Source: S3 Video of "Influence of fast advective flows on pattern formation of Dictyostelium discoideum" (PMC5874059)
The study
The authors put starved Dictyostelium discoideum amoebae in a microfluidic channel, pump buffer through at constant speed, and test how flow affects cAMP signalling. Cells stay attached to the substrate; the cAMP they release is carried downstream.

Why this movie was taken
It is one of a series at different flow speeds, here 5 mm/min. Cells are AX2-214, unlabelled, seen from above in dark field. The channel is 2 mm wide and 50 mm long. Three rows show the same field: top, original dark-field images; middle, subtracted images (frame n+3 minus frame n, 1 min apart), band-pass filtered; bottom, local phase from the filtered signal, colour scale −π (blue/black end) to π (red/black end). Contrast reflects cell shape: light means elongated cells, taken as high cAMP; dark means round cells. cAMP is not imaged directly. Images were taken every 20 s; the clock (h:min) appears to be time since starvation began, 3:55 to 6:25. Scale bar 2 mm. Flow is probably left to right, but this is not labelled.

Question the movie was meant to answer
What spatial and temporal pattern of signalling activity, if any, appears under this flow, and how does it change over time?

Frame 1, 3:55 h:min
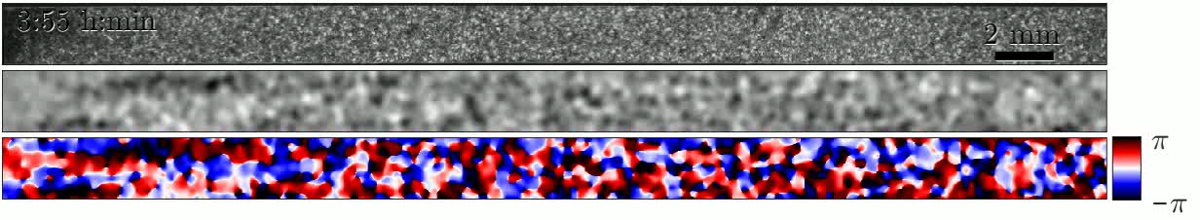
Several hours into starvation, these Dictyostelium amoebae form a carpet attached to the channel floor and show no coordinated signalling across the channel. In other work, cAMP binding to the receptor cAR1 activates adenylyl cyclase ACA. The cell secretes more cAMP, then adapts while phosphodiesterase clears the signal, and it becomes excitable again after several minutes. Neighbours relay each pulse, and cells elongate as they respond, which is the only readout here. Without flow, diffusion spreads cAMP in all directions and produces target or spiral waves. At 5 mm/min, buffer should carry cAMP downstream far faster than it diffuses, while the cells stay put. The experiment asks whether relay survives this and what shape its waves take.

At 3:55 the cells are evenly spread, with no streams or mounds. Shape changes form a fine mottle, and phase varies over a fraction of a millimetre, so neighbouring patches are not synchronised. Phase is calculated even from noise, so these patches need not be oscillating cells. Toward the probable inlet, phase patches stretch along the channel, with cells beside the walls differing from those at mid-channel. This could be weak early coordination or uneven illumination; one frame cannot decide. The cells are probably still acquiring relay competence, or signalling too weakly to entrain neighbours.

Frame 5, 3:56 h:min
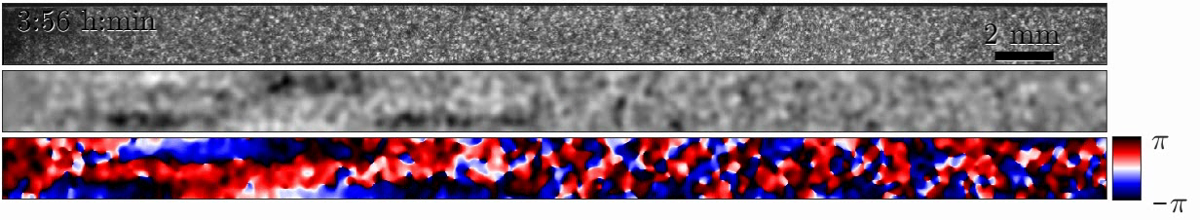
Amoebae in the probable upstream third now change shape together over millimetres, so cAMP relay seems to be coordinating at least part of the carpet. Phase patches there merged within about a minute into long bands along the channel, and cells beside both walls now differ in phase from those at mid-channel. Dark patches, where cells are probably rounding, shifted downstream along the walls by several millimetres. Crawling amoebae cannot cover that distance so quickly, so the signal is travelling, not the cells. This movement favours early coordination over the uneven illumination I left open, and supports left-to-right flow.

Flow probably stretches the wave: buffer moves slower near walls, so cAMP there should arrive later than at mid-channel. The rounding zone at one wall runs ahead of the other, so the front is not symmetric.

Farther downstream the fine mottle persists. Those cells have not been entrained, perhaps because the wave has not reached them or is too weak to relay.

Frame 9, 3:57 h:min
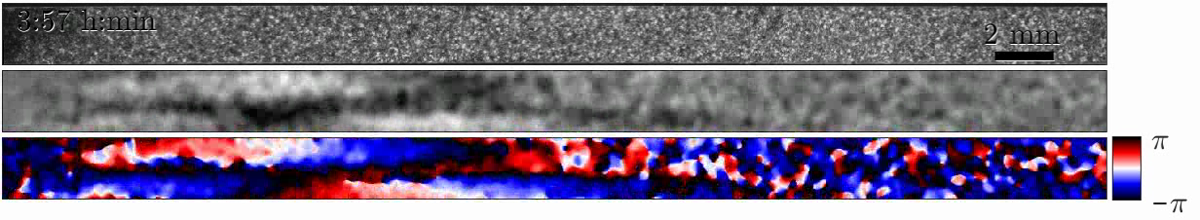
The relay is strengthening and moving downstream: wider bands of amoebae are elongating and rounding together, with stronger contrast than a minute ago. Light zones along both walls advanced at roughly 3–4 mm/min. Waves without flow usually travel at a few tenths of a millimetre per minute, so moving buffer probably carries the cAMP while cells downstream renew it. A pulse swept along passively is not yet excluded.

Cells at fixed positions step through the phase cycle in a consistent order. Beside one wall they went from rounding to elongating, while those toward the other wall went from elongating to rounding. This fits excitation followed by adaptation and clearance of cAMP.

One wall still leads by about 5 mm, so slow flow near walls, my earlier explanation, cannot alone explain the tilted front; pulses may have started at different places or times. Coherence now reaches about mid-field along the leading wall, but cells farther downstream remain unsynchronised.

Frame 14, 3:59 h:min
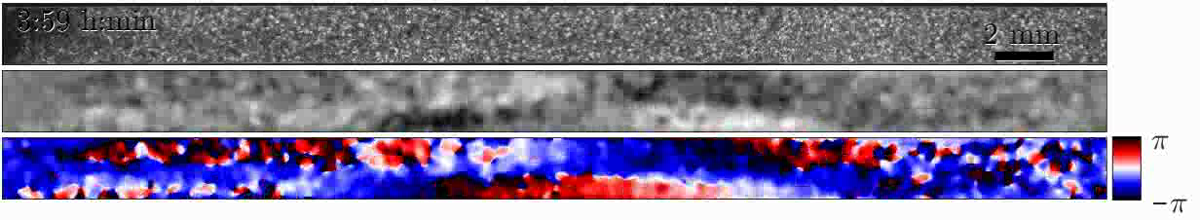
The amoebae are passing on a single travelling pulse: cells at mid-field and beyond have joined, while those upstream have largely fallen quiet. The light zones along both walls moved about 9 mm downstream in 100 s, roughly 5 mm/min, faster than my earlier estimate and close to the imposed flow. Moving buffer therefore probably sets the pace. Relay is still not proven, because passively carried cAMP could travel as fast, and contrast now looks somewhat weaker rather than strengthening.

At mid-field, cells by the leading wall went from elongating to rounding, while those opposite did the reverse. The walls remain 5–6 mm out of step, as expected if cAMP needs tens of minutes to diffuse across a millimetre and cannot even out the lag.

Upstream, the long phase bands broke into patches, so cells there have probably relaxed and adapted, with no second pulse yet. Coherence reaches about three-quarters of the field along the leading wall; cells beyond remain unsynchronised.

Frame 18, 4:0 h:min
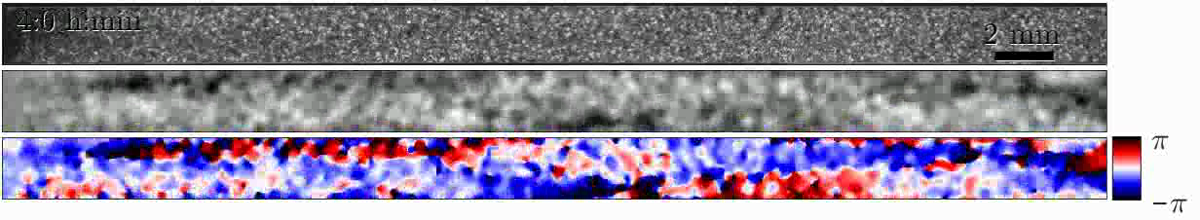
The pulse is leaving this stretch of the carpet and losing coherence as it goes: beside the leading wall, the elongating and rounding zones both moved on by roughly 4–6 mm in 80 s, but the light zone faded into fine mottle. Amoebae there are probably responding less uniformly, because the cAMP is diluting or relay is too weak to renew it fully. That weakens the case for strong relay, though contrast may be rescaled between frames.

Just past mid-field, cells at mid-channel went from rounding toward elongating, while those at the leading wall moved past peak elongation. Each group advanced about a quarter cycle, implying a period near 5–6 min, typical of this species, although the band-pass filter favours such rhythms.

Cells at the downstream end now share phase over a millimetre or so. Near the inlet, cells along the lagging wall have formed a lengthening dark band, perhaps the next cycle beginning.

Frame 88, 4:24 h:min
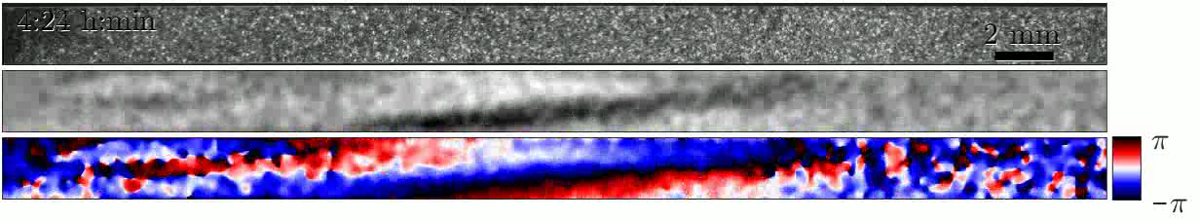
Over these 24 minutes the carpet has matured from faint, patchy coordination to regular wave trains: rounding cells now form one smooth, high-contrast band slanting across the channel. One wave follows another about every 6 min, at the slow end of the earlier estimate. Cells at a fixed spot change shape for about 2 min, then stay quiet for several, as expected of an excitable relay with a refractory phase.

Each wave starts near the inlet and sweeps downstream at roughly 5–8 mm/min, at or somewhat above the imposed flow. Waves reach the outlet, though weakened, so my weak-relay reading at 4:00 was premature. Renewed release along the way is now likelier than passive carriage. The mottle downstream is mostly cells awaiting the next wave, not cells unable to respond.

The wall that lagged at 3:59 now rounds first, about 12 mm ahead of the other. Its lead shrinks from about 2.3 min in the upstream third to about 1.7 min past mid-field, so the lagging side partly catches up as the wave travels. Probably signalling starts first at that wall near the inlet, and sideways relay narrows the delay; slightly faster flow along the other wall could do the same.

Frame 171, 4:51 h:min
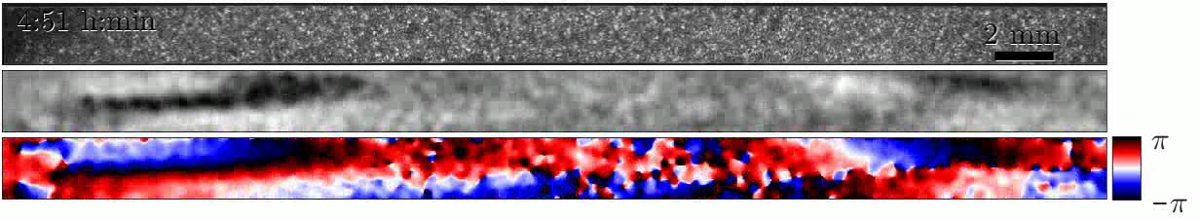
The carpet still sustains repeated cAMP waves 27 minutes later, but a second group of cells near the inlet now competes to start them. At about 4:38 cells beside both walls there rounded together, and rounding closed on mid-channel about 2 min later. From about 4:42 cells beside the formerly lagging wall rounded before those opposite, and this pulse travelled downstream ahead of its partner. Past mid-field that wall's cells therefore rounded first in the last complete pass, by about 6–8 mm. The single slant of 4:24 became a bent or arched front.

The newest wave is led again by the wall that led at 4:24, where two rounding zones now lie about 22 mm apart. The rhythm is about 5–6 min, and waves reach the outlet at 4–5 mm/min, slightly below the imposed flow and the slow end of my earlier estimate.

Upstream, rounding bands cross toward the opposite wall at roughly 0.3 mm/min, comparable to waves without flow and faster than diffusion alone should allow. This supports active relay sideways while flow carries cAMP downstream, although a tilted band swept past could mimic some of it.

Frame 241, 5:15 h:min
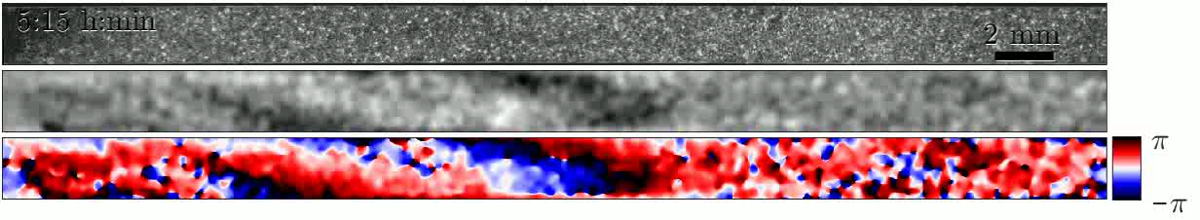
From about 4:54 to 4:58 the carpet behaved as if the buffer had almost stopped, so the flow was probably interrupted. A rounding front that had swept downstream at about 5 mm/min halted near mid-field, squared up across the channel and crept on at about 0.6 mm/min, nearer the 0.3–0.4 mm/min of the companion movie without flow. Farther downstream, small patches of cells changed shape on their own; one became a round elongating zone that widened to about 1.4 mm within two minutes, like the start of a target wave. Relay therefore continues without strong flow, but slowly, and moving buffer sets the usual downstream speed. A companion movie shows the same abrupt slowing, and new local sources, when flow is switched off.

By about 4:59 waves again ran downstream at about 5 mm/min, passing mid-field about every 5 min. Near the inlet, later waves began as forked bands of rounding cells on either side of mid-channel. In the latest one, cells in the half that lagged at 4:24 round first and those at the former leading wall last. The pacemaker is therefore probably not fixed at one wall; different groups of cells near the inlet may take over as they become excitable. Along the newly leading wall a second rounding zone follows after only about 2.7 min, perhaps from a second source. The cells remain spread, without visible streams.

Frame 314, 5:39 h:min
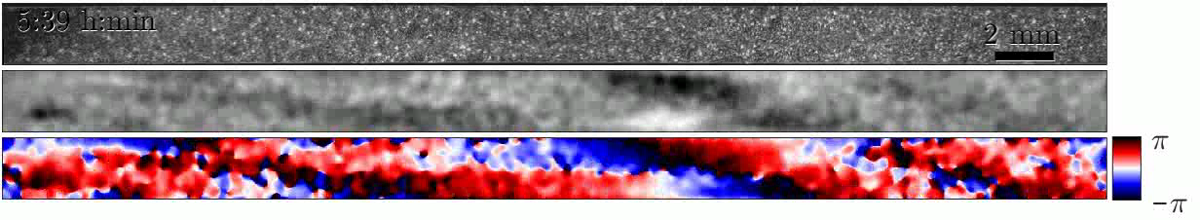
The carpet still relays wave trains, now slightly faster: rounding zones pass mid-field about every 4.7 min, down from about 5 min. In other work this rhythm also quickens with development, probably as cells make more signalling components and recover sooner. Waves still reach the outlet at about 4–5 mm/min, at or slightly below the imposed flow.

The starting group changed sides again. From about 5:20 to 5:32, cells in the half that led at 4:24 rounded first near the inlet. In the wave of about 5:26, rounding took 3–4 min to reach the opposite wall, roughly 0.4–0.5 mm/min, again consistent with sideways relay. From about 5:34 a small group beside that opposite wall, near the inlet, rounded early, while a second band began in the other half; the two met as an arched front. That wall now leads past mid-field by some 4–5 mm, so where one half is rounding the other is elongating, with a sharp boundary near mid-channel. The same small group is rounding again now. Two or more groups of cells near the inlet therefore probably compete to start each wave, as I suggested at 5:15, rather than one having become a fixed pacemaker.

The cells remain spread, without visible streams.

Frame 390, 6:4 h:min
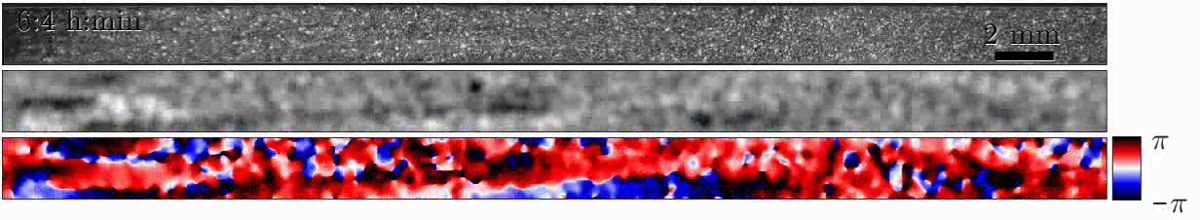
The carpet still relays, but the quickening seen at 5:39 has reversed: rounding passes mid-field every 5.3–5.7 min, and waves have lengthened into streaks lying almost parallel to the walls. The wall that led at 5:39 still leads at mid-field. Cells beside it round first, and rounding reaches the opposite wall 2–3 min later, roughly 0.5–0.6 mm/min, strengthening the case for sideways relay.

Along the leading wall, the newest rounding streak moved downstream at about 5 mm/min, as flow would carry its cAMP. At mid-channel, rounding appeared to sweep at 7–9 mm/min, faster than the imposed flow. Probably a wave travelling nearly sideways reaches mid-channel at many places almost together, so this is an apparent speed rather than faster transport; quicker buffer at mid-channel could add to it.

Responses are fainter and patchier than at 5:39, except near the inlet, where streaks of shape change stay sharp. In the unprocessed view, cells in the upstream half have begun to form faint, short lines along the flow, probably the first sign of gathering; farther downstream they remain evenly spread.

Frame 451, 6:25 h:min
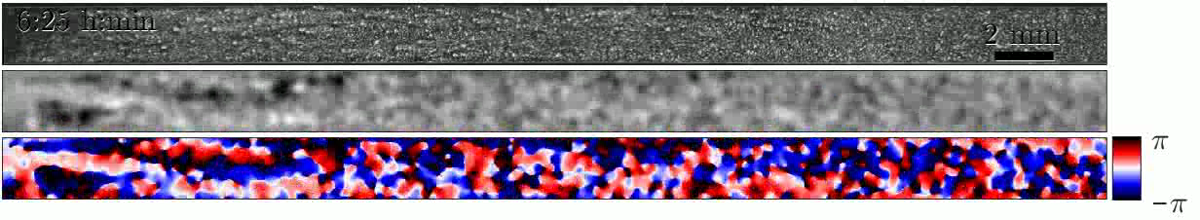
The amoebae are now gathering, while field-wide coordination breaks down. Short, dense lines of cells lie along the flow over much of the carpet, much stronger than the faint traces at 6:04 and now separated by emptier gaps; cells near the outlet remain more evenly spread. These look like early streams. Stretched waves would make cAMP gradients steepest across the channel, so cells probably crawl sideways into lines, though flow may also help align them.

Signalling is clearest within about 11 mm of the probable inlet. Along one wall there, cells rounded and then did so again about 4.3 min later; rounding then spread about half a millimetre toward mid-channel in 1–2 min, again consistent with sideways relay. A streak of elongating cells moved downstream at only 2–3 mm/min.

Farther along, phase is fragmented at mid-channel, but faint rounding waves still ran beside the walls to the outlet end at about 5 mm/min, roughly every 4.7 min, until about 6:22. Relay has therefore weakened rather than stopped downstream; in the last frames no such wave stands out. Cells in streams often stay elongated, which could also hide continuing cAMP pulses from this shape-based readout.

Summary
Starved amoebae stay attached and relay cAMP: each cell responds, releases more, adapts and recovers. Flow carries the signal downstream. At 3:55 most of the carpet was uncoordinated; by 3:56–4:00 a weak pulse crossed it at up to about 5 mm/min. By 4:24 cells fired in smooth, slanted wave trains about every 6 min, reaching the outlet at 5–8 mm/min. At 4:54–4:58 waves almost halted, probably because the flow was interrupted, then resumed. Otherwise, from 4:38 to 5:39 speeds were about 4–6 mm/min, intervals mostly 4.5–6 min, and the leading side switched repeatedly. By 6:04 waves had become faint streaks nearly parallel to the walls, and cells upstream began to line up. By 6:25 cells were gathering into lines along the flow. Shape changes were clearest within about 11 mm of the inlet, though faint waves reached the outlet end until about 6:22.

The kymograph, taken across the channel near the inlet, shows roughly 5–7 min cycles throughout. Its early bands are nearly straight across; after about 4:30 they bend, fork and change tilt, as expected if several groups of cells compete to start waves.

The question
The movie largely answers it. Under 5 mm/min flow, the carpet produces repeated waves that start near the inlet and sweep downstream at about the imposed speed. Flow and rhythm together predict a spacing near 25 mm, close to the 22 mm seen at 4:51. Waves are long and tilted, and no targets or spirals form while flow runs; small target-like patches appeared only during the 4:54–4:58 halt. Waves strengthen from faint (3:59) to clear (4:24), lose regularity (4:38–5:39), then weaken and fragment as cells gather (6:04–6:25). The rhythm persists, though band-pass filtering favours such periods. It remains unclear what triggers each wave and, because cAMP is inferred from shape, whether signalling or only its readout fades downstream.

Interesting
1. Flow sets the downstream speed and relay the sideways spread. Waves cross the channel at roughly 0.3–0.6 mm/min while moving downstream about tenfold faster. During the halt, a front fell from about 5 to 0.6 mm/min, nearer the 0.3–0.4 mm/min of the companion movie without flow; another companion movie shows similar slowing when flow is switched off. Fairly sure, though the halt in flow is inferred, not recorded. Test with a cAMP FRET sensor, tracer beads and a deliberate brief stop; acaA-null cells should not relay.

2. The leading side near the inlet changes, and waves fork. Competing groups of cells may take over as they recover; alternatively, fresh buffer may remove cAMP and phosphodiesterase there, making the inlet a pacemaker. The switching is clear, the cause a guess. Test by adding phosphodiesterase or low cAMP to the buffer, or reversing flow.

3. Cells line up along the flow from about 6:04, upstream first. Steep gradients across the channel may guide them, or shear may align them; in other work, amoebae under strong shear crawl with the flow (PMC3919814). A companion movie at 10 mm/min also ends in lines along the channel. The alignment is clear, the mechanism uncertain. Test by tracking labelled cells, stopping flow before gathering, and comparing acaA-null cells under equal shear.

